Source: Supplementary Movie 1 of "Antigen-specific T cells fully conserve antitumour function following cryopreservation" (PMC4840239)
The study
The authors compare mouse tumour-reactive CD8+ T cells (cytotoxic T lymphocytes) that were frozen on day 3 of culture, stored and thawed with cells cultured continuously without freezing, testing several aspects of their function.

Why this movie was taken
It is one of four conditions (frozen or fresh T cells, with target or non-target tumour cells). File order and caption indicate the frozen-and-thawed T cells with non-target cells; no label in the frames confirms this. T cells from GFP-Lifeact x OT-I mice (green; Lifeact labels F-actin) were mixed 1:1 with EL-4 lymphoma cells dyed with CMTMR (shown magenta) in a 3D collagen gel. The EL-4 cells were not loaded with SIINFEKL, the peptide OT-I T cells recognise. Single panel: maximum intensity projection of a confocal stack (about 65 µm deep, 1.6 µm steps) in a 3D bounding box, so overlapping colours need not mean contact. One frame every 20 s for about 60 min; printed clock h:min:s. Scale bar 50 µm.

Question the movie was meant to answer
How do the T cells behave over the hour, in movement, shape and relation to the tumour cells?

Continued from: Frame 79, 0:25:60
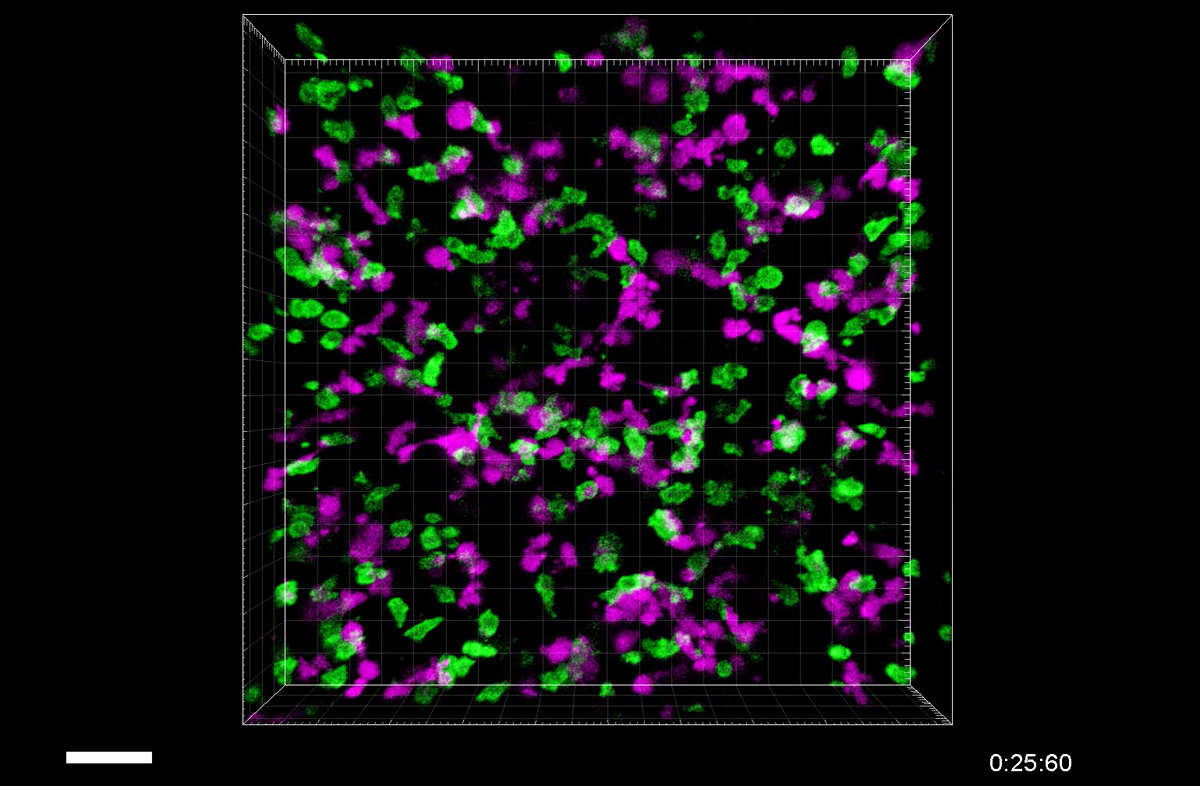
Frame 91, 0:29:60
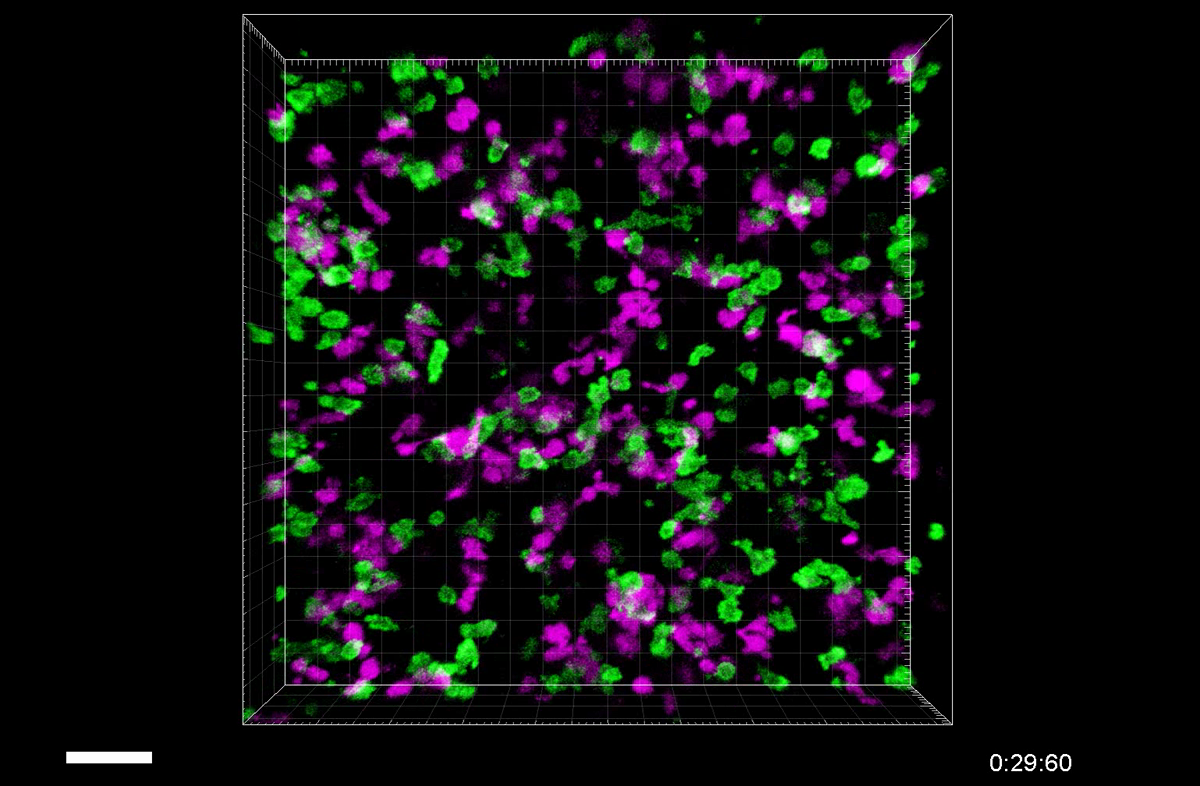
T cells are now dispersing from places where they had crowded, which argues against collective arrest there. Along the column right of the central EL-4 cluster, the T-cell signal thins and spills from the lower end between about 0:26:40 and 0:27:60, with irregular T cells appearing just below while the EL-4 cells stay. From about 0:28:40, other T cells form a short chain reaching upward out of the central cluster, probably following one another through a gap.

The compact T cell below the cluster also loosens late, leaving its EL-4 cell largely uncovered by 0:29:60, so compaction there did not lead to lasting attachment. By contrast, the T cell right of centre that slid off the bright EL-4 cell stays over the neighbour it reached, still without evidence of a synapse.

Small, scattered Lifeact bodies persist below and to the right of the column, perhaps fragments of an unfit T cell or the dim edges of deeper cells. The round T cell right of centre remains immobile.

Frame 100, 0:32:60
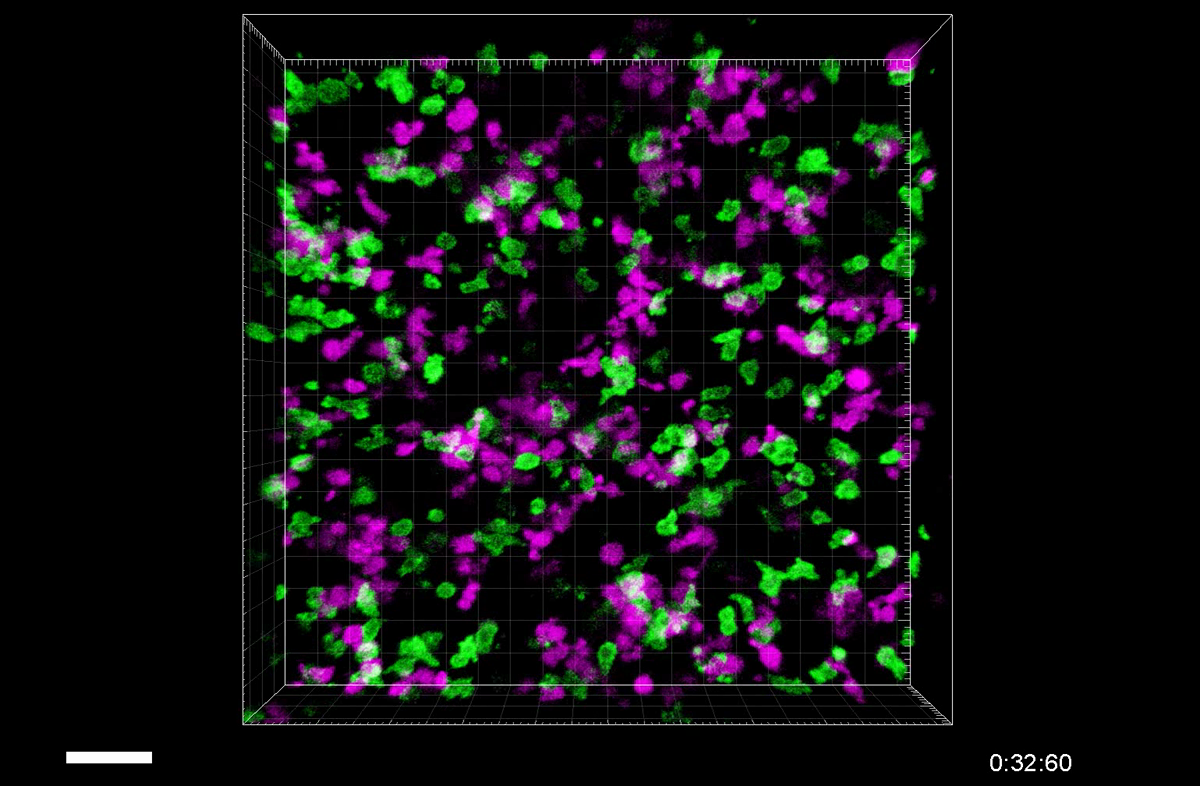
T cells leaving the central EL-4 cluster crawl together and then stop at another group of EL-4 cells. The chain that was reaching upward advances about 15–20 µm to the lower tip of the EL-4 strand by about 0:30:60, then bunches into a compact, lobed clump that is still there at 0:32:60. Cells sharing a gap would move in file and pile up where the strand or matrix blocks them; adhesion could also hold them without antigen.

Near the lower right, one T cell draws out a narrow process by 0:30:60, then advances into an elongated, branching group, while a neighbouring arched chain breaks up.

Dispersal is not uniform: T cells again curve around EL-4 cells in the right-hand column. The T cell right of centre also still overlaps the neighbour it reached, now after about seven minutes, so some stays are long even in this presumed non-target condition. To the right of the column, the small, scattered Lifeact bodies keep their places while whole T cells pass over them. Immobile remnants of an unfit T cell would behave like this; the dim edges of deeper, crawling cells should not.

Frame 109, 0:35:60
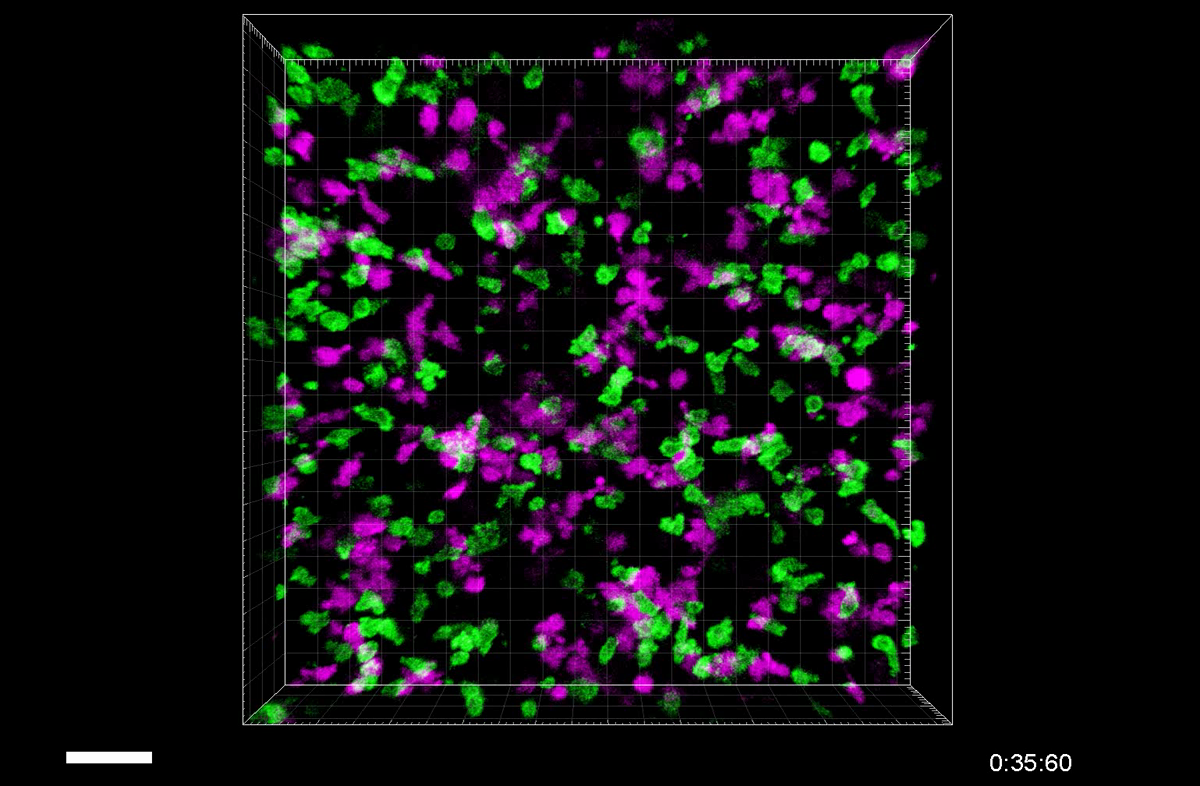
T cells that had piled up at the lower tip of the EL-4 strand are separating, so that stop was temporary. From about 0:33:60 the lobed clump stretches, and by 0:34:40 it forms a chain. By 0:35:60 one T cell lies over an EL-4 cell at the strand's flank, while an elongated body sits below, clear of it. Renewed protrusion at different fronts probably pulled the cells apart, favouring a traffic jam over lasting adhesion.

Right of centre, the T cell that had slid from the bright EL-4 cell to its neighbour spreads back along the pair from about 0:33:60, rounds up, and ends stretched over both. If it is one T cell throughout, as its unbroken profile suggests, it has now worked these two EL-4 surfaces for about 18 minutes. Its actin cortex is still being remodelled, consistent with prolonged surface probing, though a synapse is not excluded. At the lower right, the branching group extends a long process around 0:34:40, then contracts into a lobed form.

The round EL-4 cell near the right edge, round since the start, remains undivided and brightly dyed. A non-motile state or early death without dye loss is likelier than mitosis at this length.

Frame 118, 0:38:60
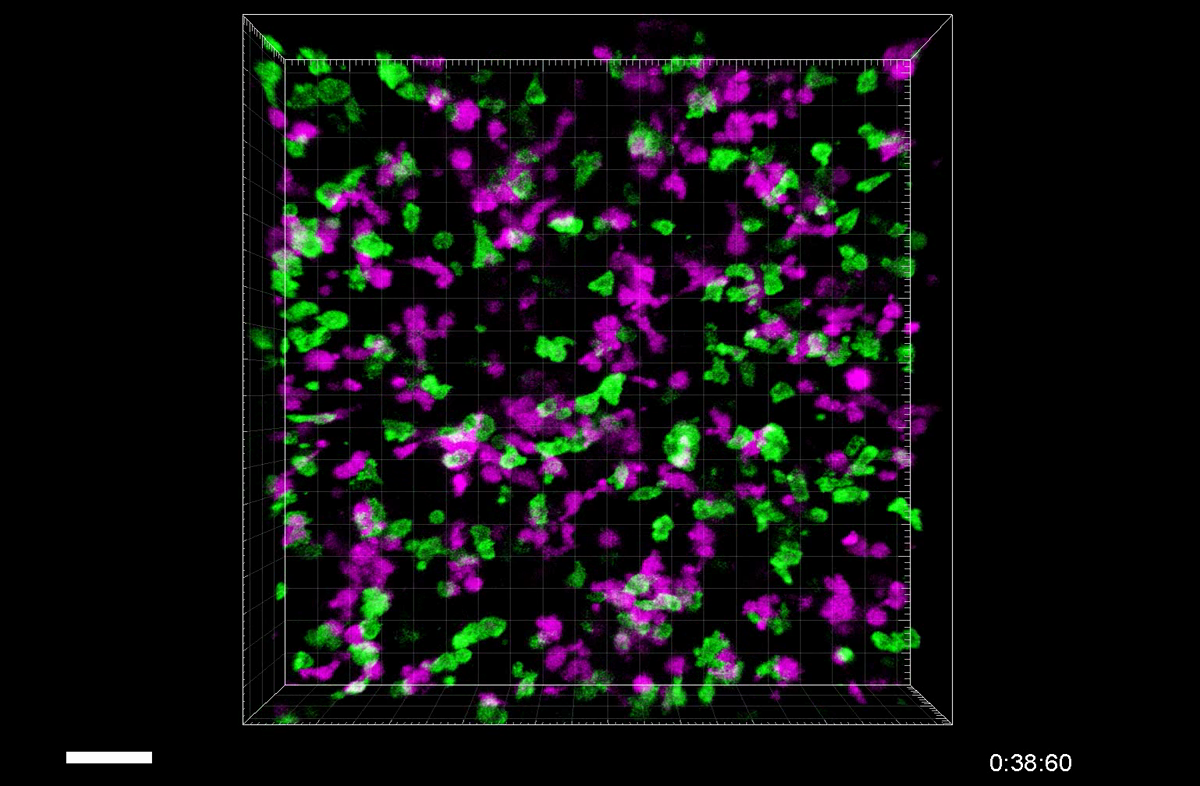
T cells are leaving some EL-4 cells and gathering at others, so this still looks like search rather than lasting capture. The T cell at the flank of the central EL-4 strand crawls about 15–20 µm clear of it in three minutes, while the EL-4 cell stays. Just below, the other T cell from that pile-up stays broad and lobed until about 0:37:60, then elongates toward the central cluster. This is probably repolarisation, with one actin-rich front winning over competing protrusions, although a second cell joining in line could lengthen the profile.

Near the lower right, T-cell signal clears from an EL-4 cell by about 0:37:20; the tumour cell remains, with no sign of dye loss.

In the right-hand column, irregular T cells draw into a compact, rounded group around EL-4 signal by 0:38:60. Crowding or adhesion could do this without antigen, and projection cannot show whether T cells truly wrap an EL-4 cell. A T cell also brushes the upper edge of the round EL-4 cell near the right edge for about a minute (0:36:40–0:37:60) and moves on, leaving it unchanged: a touch-and-leave encounter, if the two lay at the same depth.

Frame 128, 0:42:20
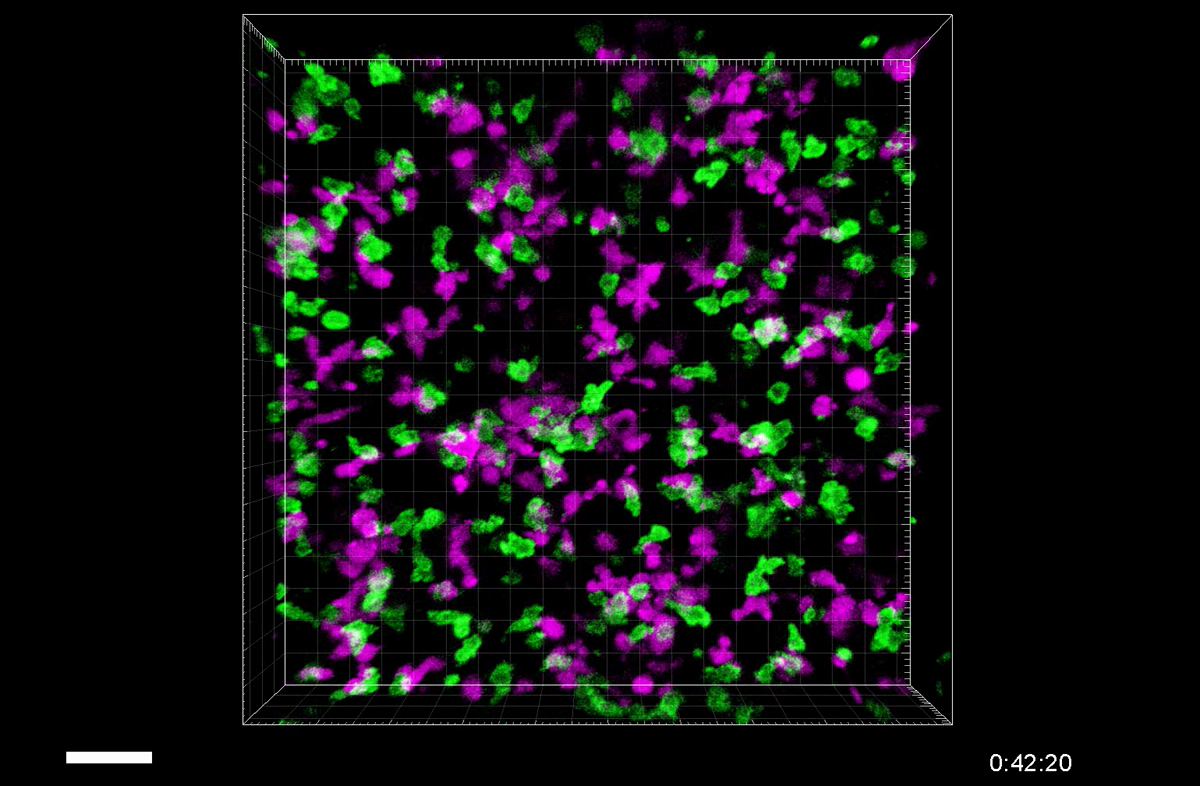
The T cells are still migrating, and one now shows directional persistence. The T cell that left the flank of the central EL-4 strand crawls roughly another 20 µm away from it, narrowing by about 0:40:40 and compacting by 0:42:20. An actin-rich front probably stayed dominant, then yielded to rear contraction. At about 6–7 µm per minute this is steady searching, with no antigen stop signal apparent.

At the lower EL-4 cluster, a T cell emerges onto the lower right flank by about 0:41:20, while others still overlie it. To its right, a T cell stretches out and travels about 15 µm, ending close to another EL-4 cell.

Elsewhere T cells stay. The compact group in the right-hand column loosens without dispersing. Farther right, Lifeact spreads over a bright EL-4 group that has carried T cells without a break for over 20 minutes, although T cells have joined and the individual occupants are uncertain. Adhesion, crowding or a synapse remain possible. The small Lifeact bodies near the column still hold their place, as T-cell fragments or blebs would. The round EL-4 cell is unchanged.

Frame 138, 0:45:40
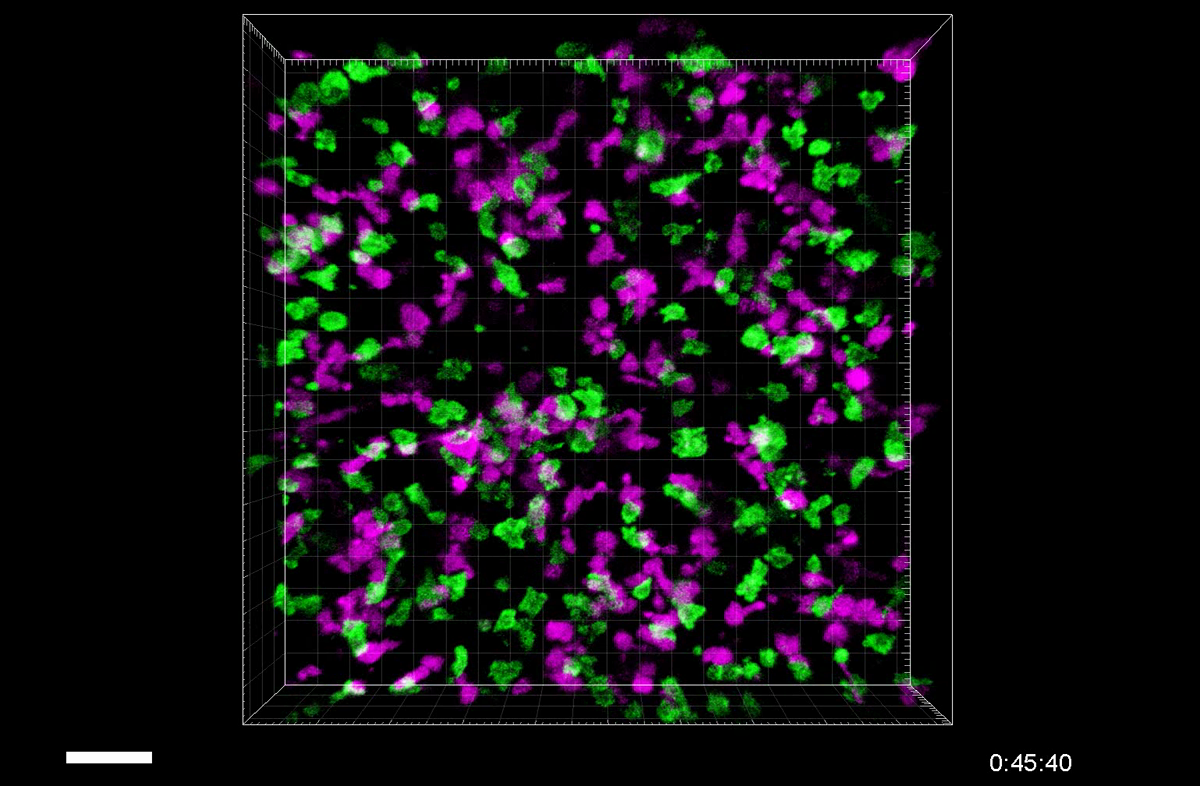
The T cells are still turning over their associations with EL-4 cells, though a few persist. Just left of the central cluster, a T cell clears the EL-4 cell it overlay and crawls roughly 10–15 µm toward the cluster by 0:45:40; the tumour cell stays, fitting release without an antigen stop signal.

In the right-hand column, the T-cell group becomes compact again, but the CMTMR signal within it fades steadily from about 0:42:60 to roughly a third by 0:45:40. No dyed body is seen emerging from the group, and the EL-4 cell just below keeps its dye. The hidden EL-4 cell may have slipped deeper or retracted, or it may have lost its dye through lysis; this is the one place so far where T-cell clustering precedes loss of an EL-4 signal, but nothing here reports death.

Farther right, a T cell still covers the bright EL-4 cell, reshaping without leaving. Over the bright left end of the central cluster, Lifeact forms a rim from about 0:43:20. An actin ring occurs at cytotoxic synapses, but a T cell's ordinary cortex seen in projection would look the same.

The round EL-4 cell remains unchanged.

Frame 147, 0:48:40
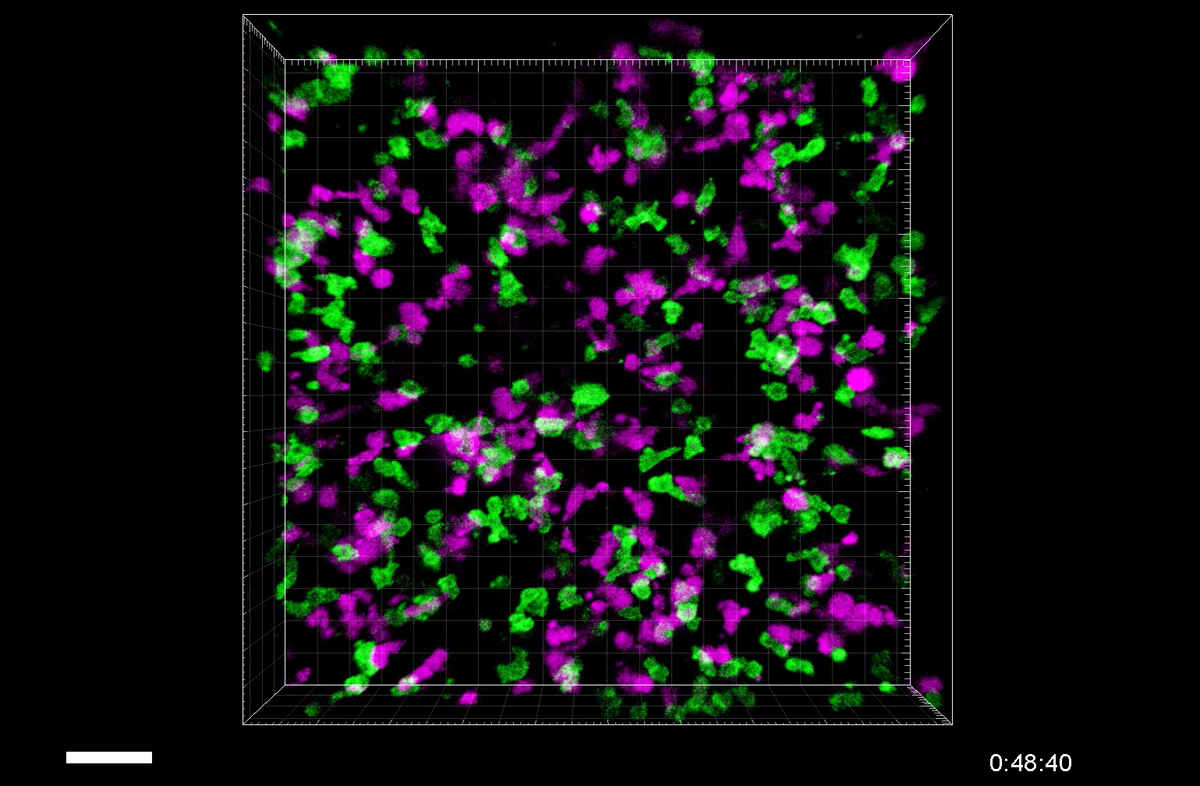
The T cells are still breaking out of compact groupings and crawling on. The compact group in the right-hand column, which no longer overlies an EL-4 signal, becomes multi-lobed by 0:46:40 and separates into at least two T cells by about 0:47:40. By 0:48:40 the two largest lie roughly 25 µm apart, one narrow and one shorter, with a third small body close to the shorter one. Overlapping cells extending separate fronts explains this better than division, since no mitotic rounding or cleavage furrow is visible. Their departure after the tumour signal faded would fit release once an EL-4 cell had gone, but crowding that simply loosened would look the same.

Farther right, the T cell over the bright EL-4 cell spreads off its lower right side, though overlap remains, so the long stay is loosening. At the left end of the central cluster, the Lifeact rim breaks into irregular patches, which weakens the idea of a stable synaptic ring.

Gathering continues too: near the round EL-4 cell, a row of T cells bunches over neighbouring EL-4 cells by about 0:47:40, and right of the cluster's centre a T cell flattens over an EL-4 cell. Crowding or adhesion could explain both. The round EL-4 cell stays brightly dyed and undivided.

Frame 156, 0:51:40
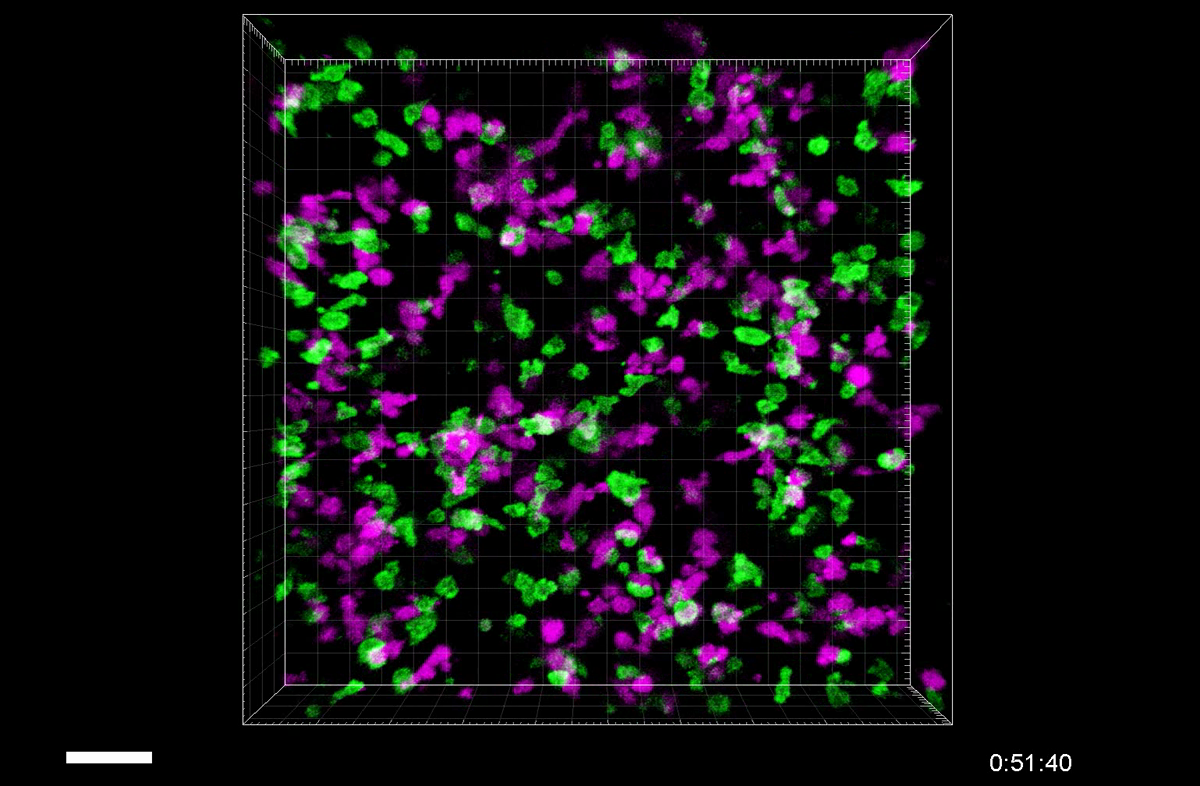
The T cells are still meeting, separating and moving on, so late in the hour they remain dynamic. Right of the central cluster, the narrow T cell that had just separated meets another T cell below it by about 0:49:60. The pair draws into one compact, lobed profile by 0:51:20, leaving the EL-4 cell beside it uncovered. T cells evidently bunch without a tumour cell to hold them, which supports crowding or T-cell adhesion as a cause of earlier clumps.

Two other T cells do the opposite. One in the lower EL-4 cluster and one below the EL-4 cluster above and left of centre each settle over a single EL-4 cell, and Lifeact draws into a ring that hardly changes through the interval. This is the steadiest T-cell/EL-4 pairing yet; a synapse, adhesion or a T-cell cortex seen end-on could all give it.

Above the central cluster, a T cell crawls about 15 µm away from an EL-4 cell at roughly 5 µm per minute. In the EL-4 column nearer the right edge, a compact T-cell group splits, one cell emerging on its left flank. At the left end of the central cluster, T-cell signal shifts outward, exposing still brightly dyed EL-4 cells. The round EL-4 cell remains unchanged.

